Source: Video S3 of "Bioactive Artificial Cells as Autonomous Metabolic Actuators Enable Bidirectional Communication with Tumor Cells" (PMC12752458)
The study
The authors build artificial cells (ACs), hollow protein-polymer capsules (proteinosomes) about 15-30 µm across, load them with enzymes, and culture them with tumor cells to test whether the two exchange metabolites. Lactate oxidase (LOx) turns lactate into pyruvate and hydrogen peroxide; pyruvate decarboxylase (PDC) turns pyruvate into acetaldehyde.

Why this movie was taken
It is live imaging of 4T1 mouse triple-negative breast cancer cells cultured with ACs holding both enzymes (P@PDC/LOx). A companion movie shows 4T1 cells with empty ACs. Single panel: green over a greyscale transmitted-light image. Green is probably CellTracker Green, the 4T1 cell stain used in the paper's related confocal images; the stain is not stated for this movie. The ACs are spherical and have no separate colour visible here. 150 frames; frame interval, total duration and scale are not given, and no clock or scale bar is visible in the first and last frames.

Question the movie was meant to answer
How do 4T1 cells look and behave over time when cultured with ACs carrying both enzymes?

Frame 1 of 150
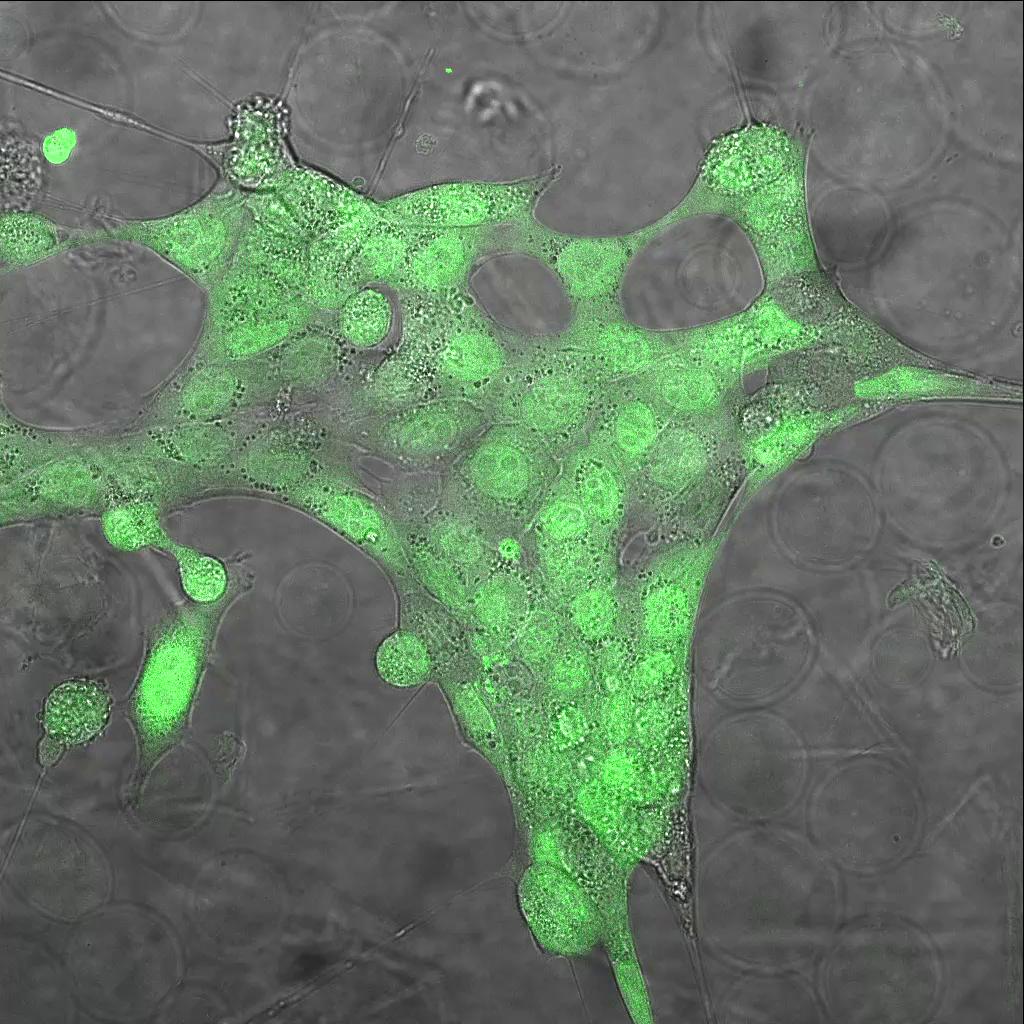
The 4T1 cells are living as a cohesive, spread colony surrounded by artificial cells, the faint spherical outlines around it. Tumor cells like these typically ferment much of their glucose and export lactate. In the capsules, LOx should use oxygen to convert that lactate to pyruvate and hydrogen peroxide, and PDC should turn the pyruvate into acetaldehyde and CO2. Peroxide and acetaldehyde can diffuse back and stress the cells, so the movie asks whether the colony holds its form beside this chemistry, which is itself invisible here.

At the start most cells look intact: they stay flat and in contact, with discernible nuclei, and hold stain throughout the cell body. If this is CellTracker Green, that means esterases cleaved the dye and membranes retained it. The smooth, inward-curving free edges and the gaps bridged by cells suggest contractile tension between adhesion sites, while thin processes reach out over the substrate. Dark granules around many nuclei are probably vesicles or lipid droplets.

The colony is not uniform. Several cells at its margin are rounded, perhaps dividing or loosening their adhesion, and a few granular, weakly stained ones may already be dying. Since time already spent with the capsules is unknown, this is a reference state, not necessarily an untreated one.

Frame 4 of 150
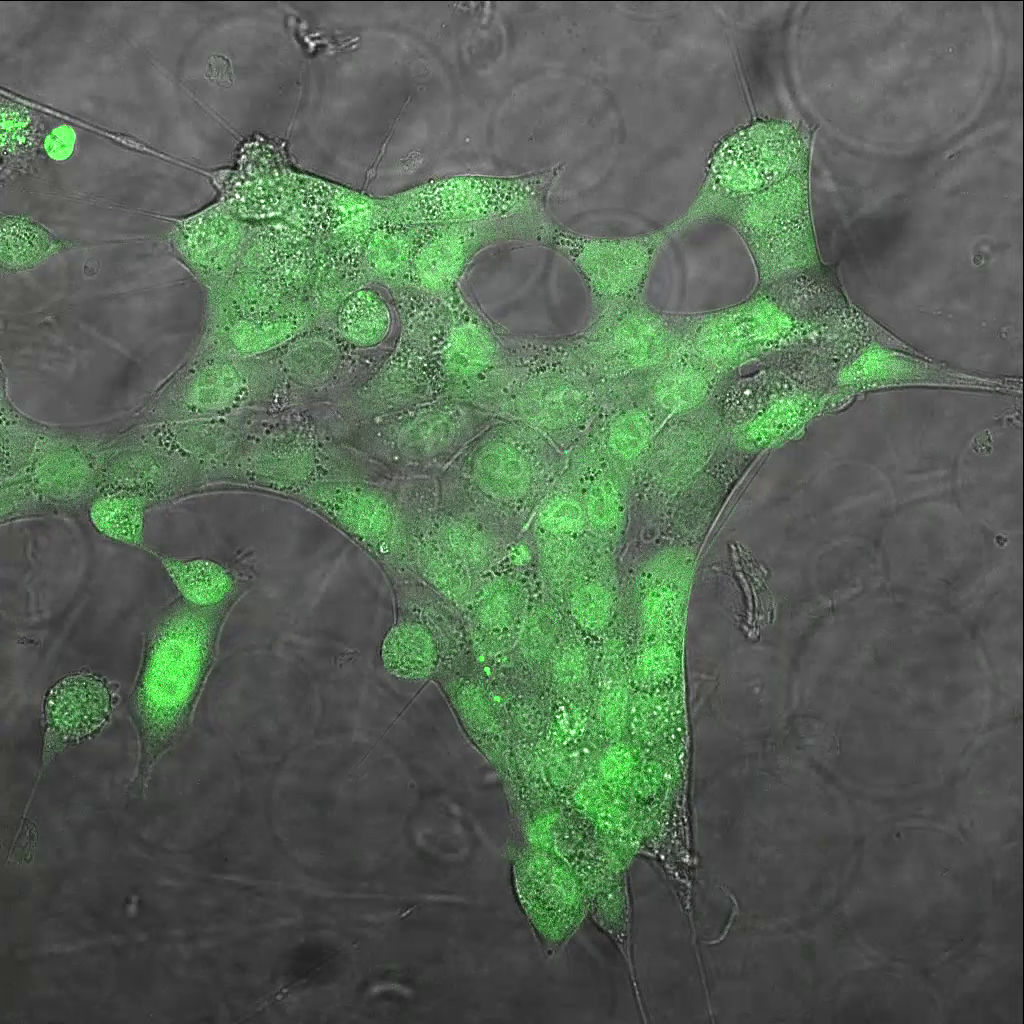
The 4T1 colony is pulling in its extensions while holding together, most likely through actomyosin contraction as weaker adhesions release. The stained process at its lower tip withdraws over successive frames and leaves thin strands like retraction fibres. The cellular bridge above the large gap at one side also thins to threads, and the spindle-shaped cell at the opposite corner shortens. Internal gaps change unequally, one widening while its neighbour shrinks, so cells are redistributing rather than the whole sheet collapsing.

The two rounded cells joined by a narrow bridge become less spherical and more drawn out. They may be daughters respreading after division, which would favour that reading over adhesion loss for this pair, though no division was seen.

Most cells keep their stain and visible nuclei, so there is no widespread membrane failure. Retraction could be ordinary motility or early stress. The capsule outlines shift between frames, so local exposure probably varies.

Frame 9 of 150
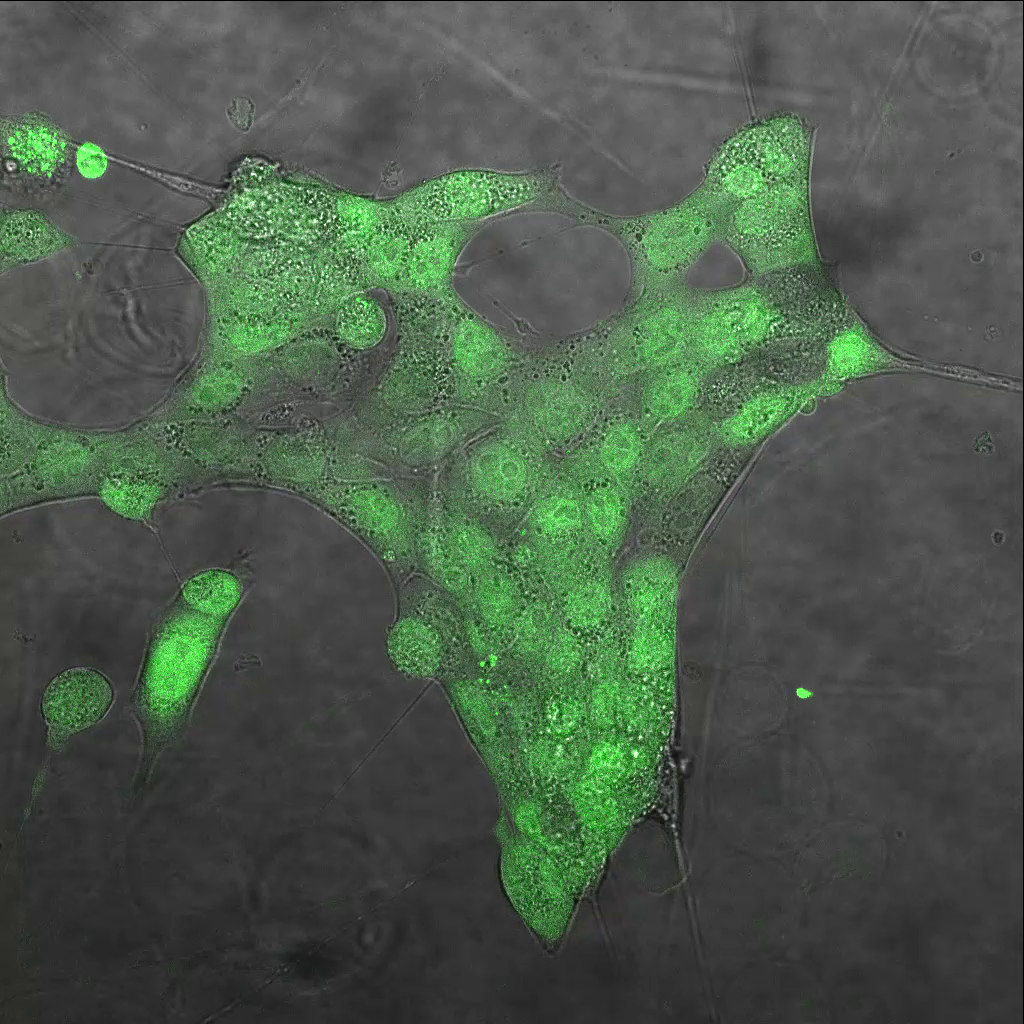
The 4T1 colony is redistributing its cells, closing one internal gap at its neighbour's expense. The cells between the two gaps shift steadily toward the smaller one, which shrinks to a small triangle while the other widens. Crawling or contraction of an actomyosin cable around the edge could draw the gap shut. Either requires living, attached cells, so the colony is still motile beside the capsules.

The two bridged cells part: one flattens into the colony margin, the other settles against the bright elongated cell, and only a fine thread remains between them. This fits late daughter separation, but two migrating cells pulling apart would look similar.

Stress signs remain local. A few small blebs appear along the margin near the side tether, where one cell shortens and rounds. The isolated rounded cell loses its knobbly outline and becomes smooth, so that surface blebbing was probably reversible. Its stain nevertheless dims by roughly a quarter, more than the field as a whole, so smoothing alone does not show that the cell is recovering.

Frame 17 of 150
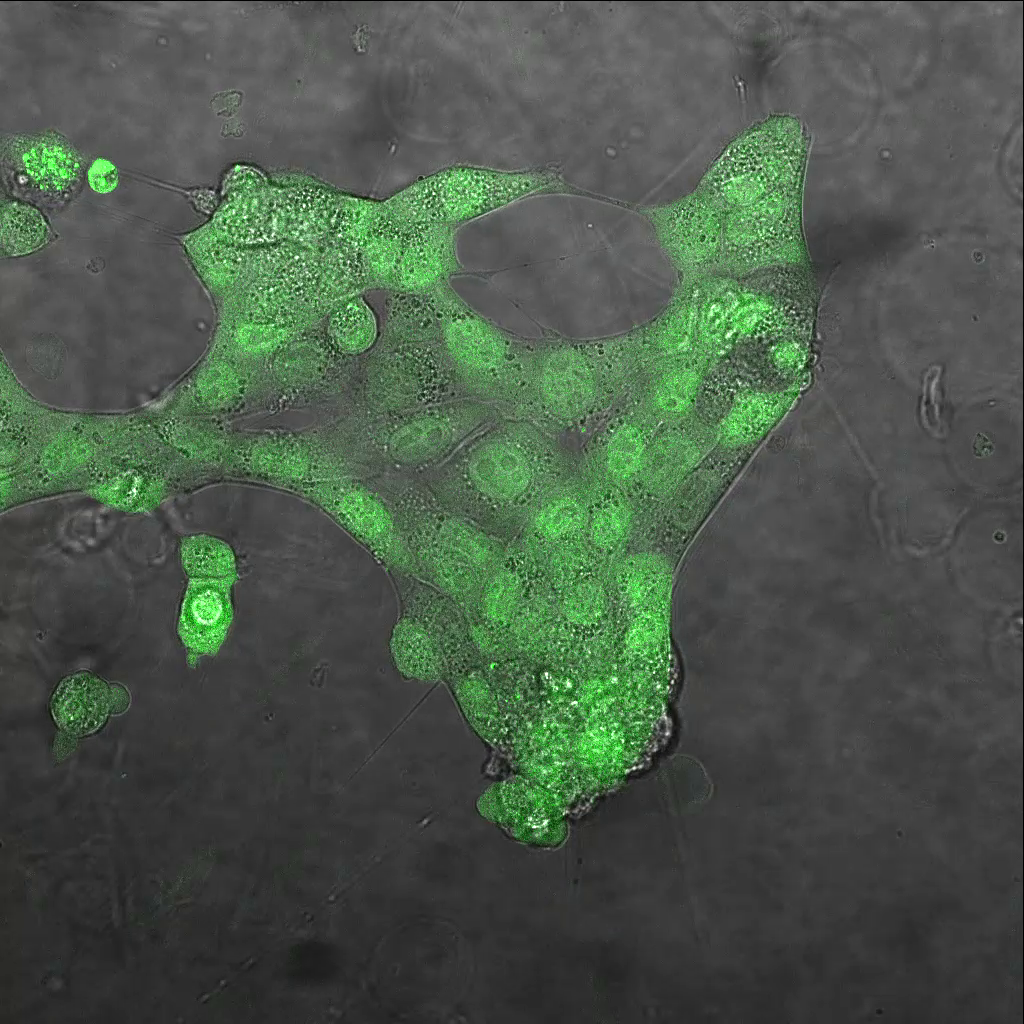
The colony is losing its anchorage at its margin, and stored contractile tension is pulling the freed edges inward. The side tether lets go first: its corner cell recoils, rounds and blebs. The small gap closes at about the same time, so slack from that release may have helped any crawling or cable contraction, while the large gap widens.

The lower tip shortens only slowly at first, then collapses abruptly into a thick, blebbing heap, as expected when adhesions fail under load. Almost together, the detached elongated cell shortens sharply beside its smaller partner. Blebs form where actomyosin pressure lifts membrane off a weakened cortex. The isolated rounded cell now bears a large smooth bleb, so its earlier smoothing was not lasting recovery.

Retained stain argues against widespread lysis, and interior cells remain flat with visible nuclei. Margin-first injury would fit peroxide or acetaldehyde stress, but mechanical detachment alone could produce it too.

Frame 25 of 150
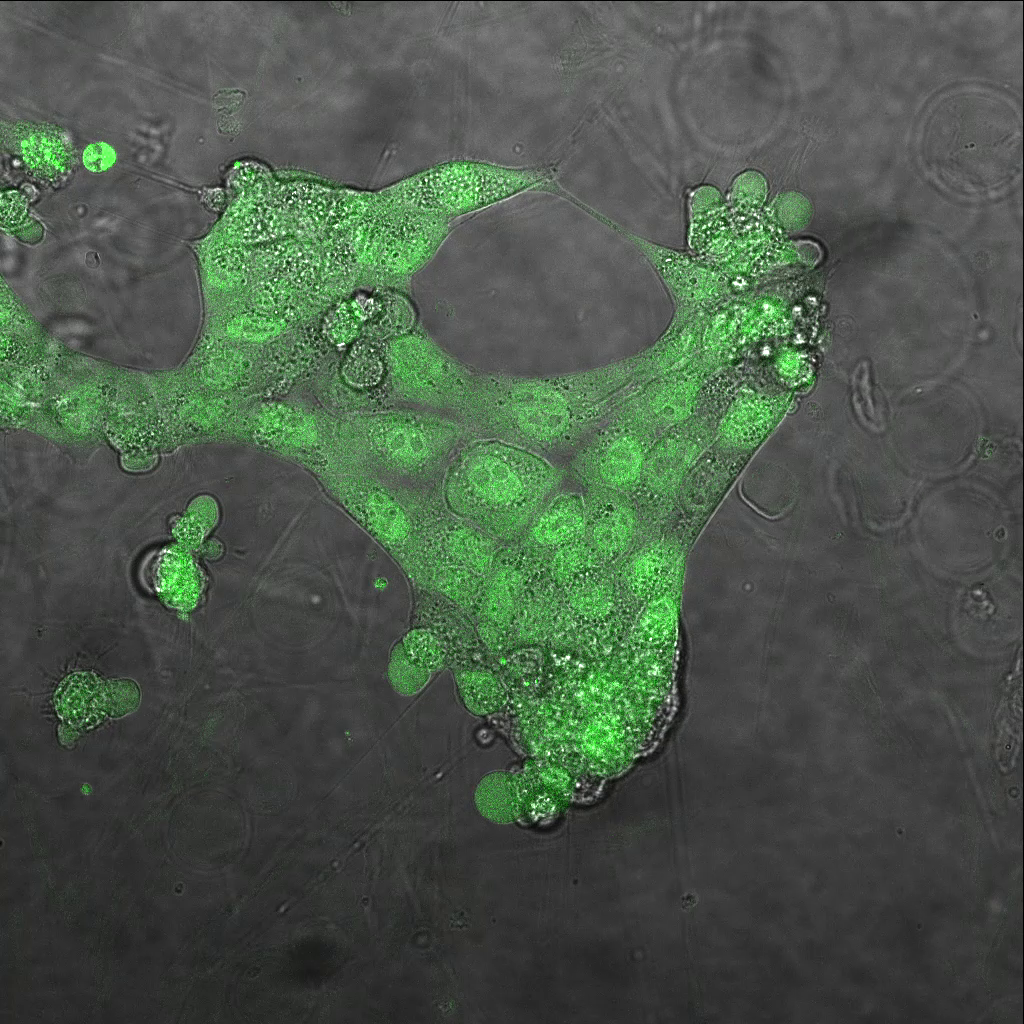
Blebbing and collapse are now spreading cell by cell through the 4T1 colony, and no longer only where a visible tether gives way. The upper outer lobe is still spread at first, then shrinks within a few frames into a granular mound crowned by swelling blebs. Inside the colony, where only a narrow slit surrounds one rounded cell, that cell blebs from about frame 19. Two flat, weakly stained neighbours then raise large, faint balloons, although more strongly stained cells beside them stay flat. No tether recoils at this site, so mechanical release explains less than before.

Several blebs enlarge and persist across frames. Their smooth, stained contents suggest that cytosol has entered while granular organelles stayed behind, probably because the actin cortex cannot reassemble and retract them. Retained stain means these membranes still hold. Injury by peroxide or acetaldehyde is plausible, but blebbing cannot separate apoptosis from necrotic swelling.

Touching cells differ. The detached pair had shortened together, yet the smaller member puts out large blebs from about frame 19, while its brighter partner shows only small ones until it abruptly changes shape at frame 25.

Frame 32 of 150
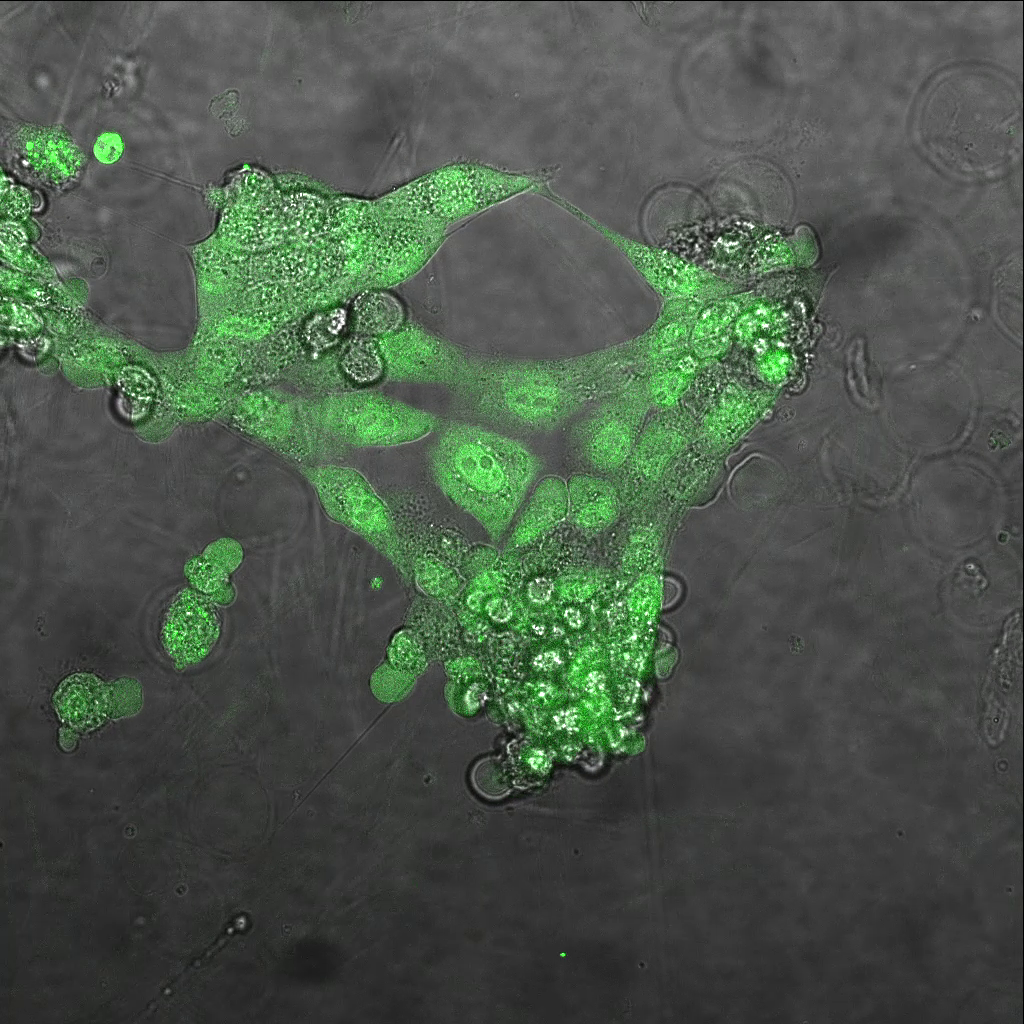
Some 4T1 cells are now losing membrane integrity, so injury has moved beyond blebbing. On the upper outer lobe, the balloons swell and lose stain until only faint shells surround a dark, granular body. Inside the colony, the rounded blebbing cell shrinks to a granular remnant and is almost unstained by frame 29. Swelling followed by leakage of cytosolic dye fits primary necrosis or late apoptosis, and the earlier evidence for intact membranes no longer holds at these sites. The lower tip's large bleb also pales at frame 30, but it gains a dark refractile rim rather than size, so it may have risen out of focus instead of emptying.

Collapse also advances inward from the lower heap, where cells contract into crowded, refractile, granular mounds. The left arm, flat before, becomes lumpy and blebbed too. Ahead of the lower front, interior cells draw in their borders and become angular as dark gaps widen between them, yet they keep their stain and clear nuclei. Contractile pulling from the heap, failing junctions, or both could separate them. Spread at several sites fits oxidative or aldehyde injury, but neither is measured here.

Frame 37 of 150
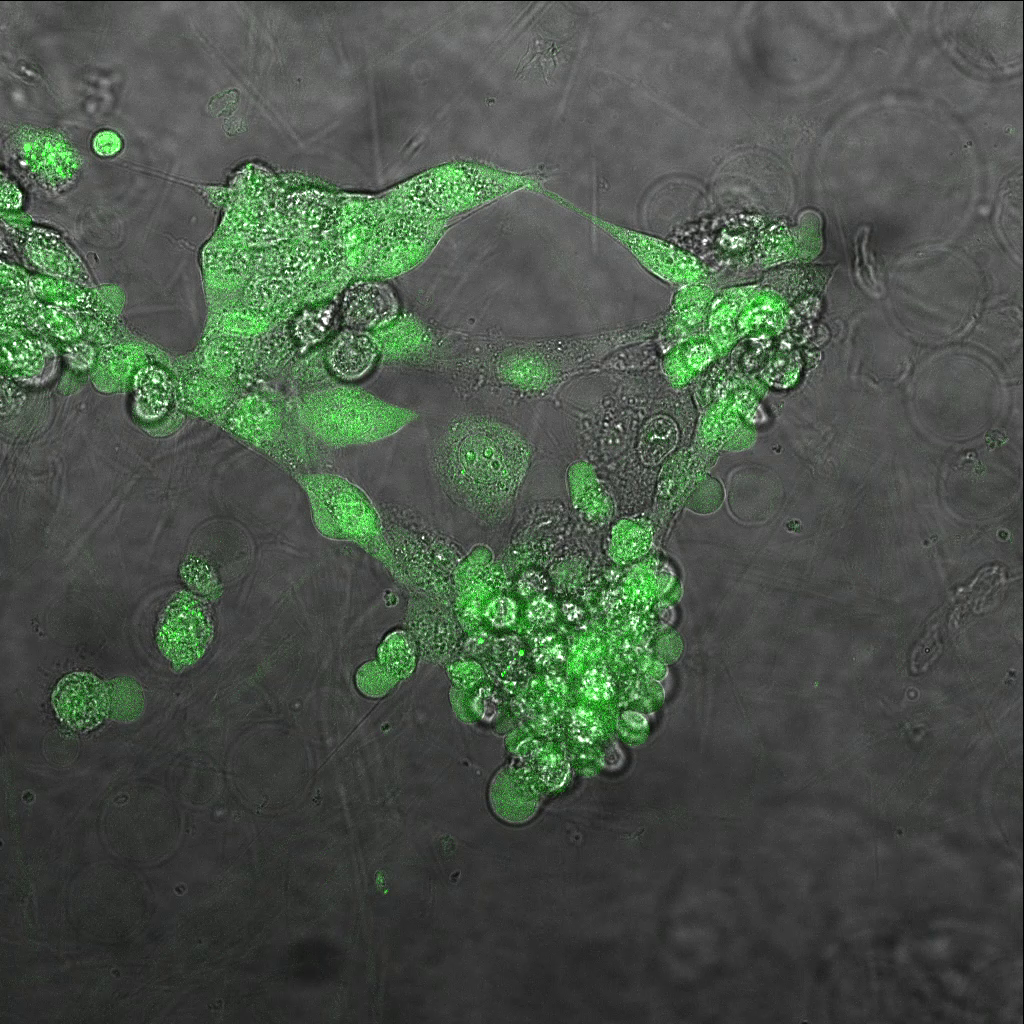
Membrane failure has now reached the flat interior of the 4T1 colony. Along the front above the lower heap, one cell after another empties within a frame or two, leaving a spread, granular ghost with a sharply outlined nucleus. At least one of them, beside the large polygonal cell, spreads its stain into a smooth bulge at frame 34 that is only a pale shell by frame 35. Flat cells can therefore balloon as they lyse, even though the body stays spread. Leakage through a permeable membrane explains the loss better than contraction, and fits necrosis or late lysis.

The polygonal cell had brightened while drawing in its borders. At frame 35 it loses about 40% of its stain in one step and its pointed corners blur, with no balloon visible. Residual stain, probably dye bound to protein, marks its nucleus.

Touching cells still differ: one neighbour stays stained but shrinks into a compact body, and the upper lobe remains spread. The detached pair's smaller bleb swells into an empty shell. The lower tip's bleb, dark-rimmed and pale for several frames, comes back into focus still stained, so its membrane had held.

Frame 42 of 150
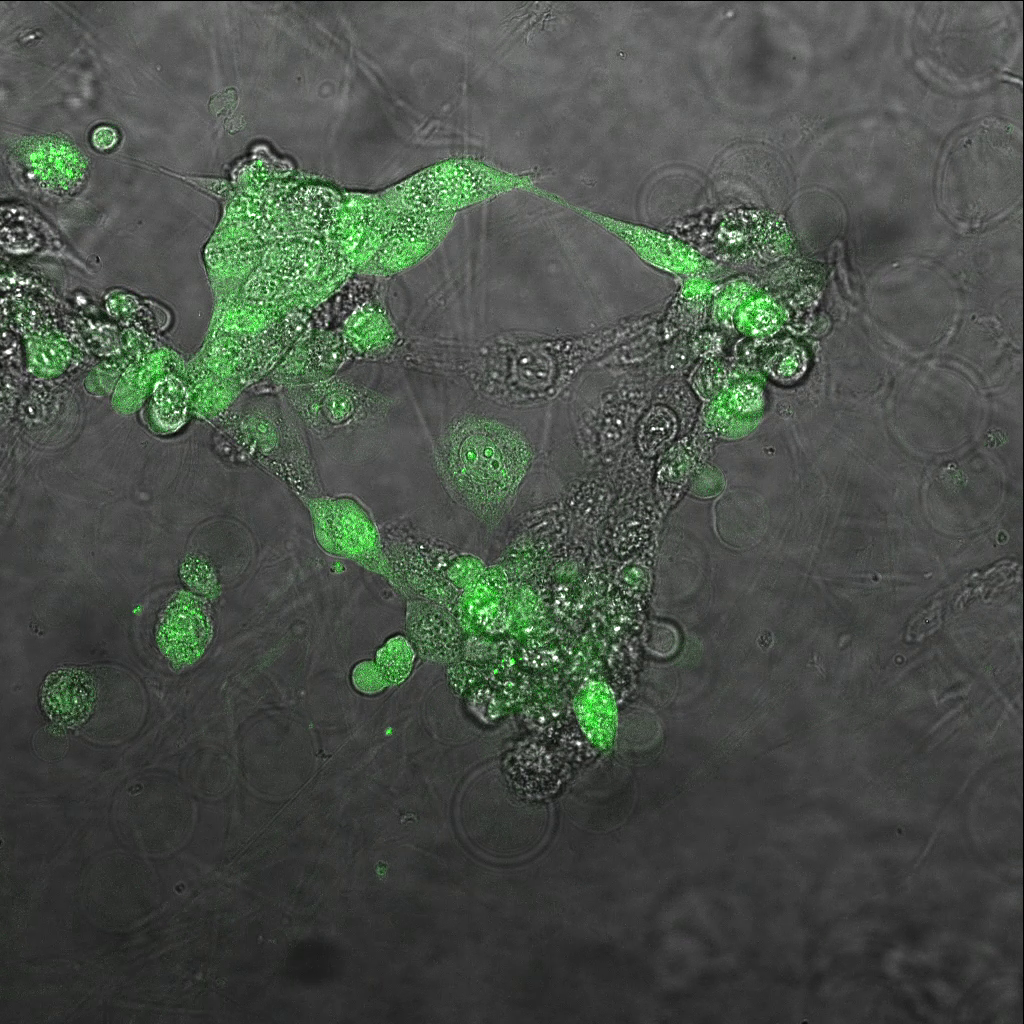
Lysis is now sweeping through both the heaped and the flat 4T1 cells, each cell failing abruptly at its own moment. At the lower tip, the stained bleb becomes a larger, empty shell in a single frame while its cell body loses most of its stain, as expected if a shared cytosol drains through one ruptured or leaky membrane. Loss then spreads up the heap's outer side. The isolated rounded cell holds its bleb longer; the bleb swells, then empties, leaving dimmer granular stain in the body. Swelling before loss favours osmotic failure over simple defocus.

Flat interior cells follow the same route. At frame 38 the pointed cell puts out a stained bulge as its body fades, and within two frames a large pale shell lies beside its granular remains. The compact cell near the polygonal ghost does likewise. The bridge cell empties over frames 39-40 with no clear balloon. The polygonal cell's remaining stain stays nearly steady and marks its nucleoli, supporting dye bound to protein rather than an intact membrane.

Parts of the left arm also fade, but the upper lobe stays spread and stained, with new blebs at one corner. A shared insult with differing cell tolerance or exposure could explain this staggering.

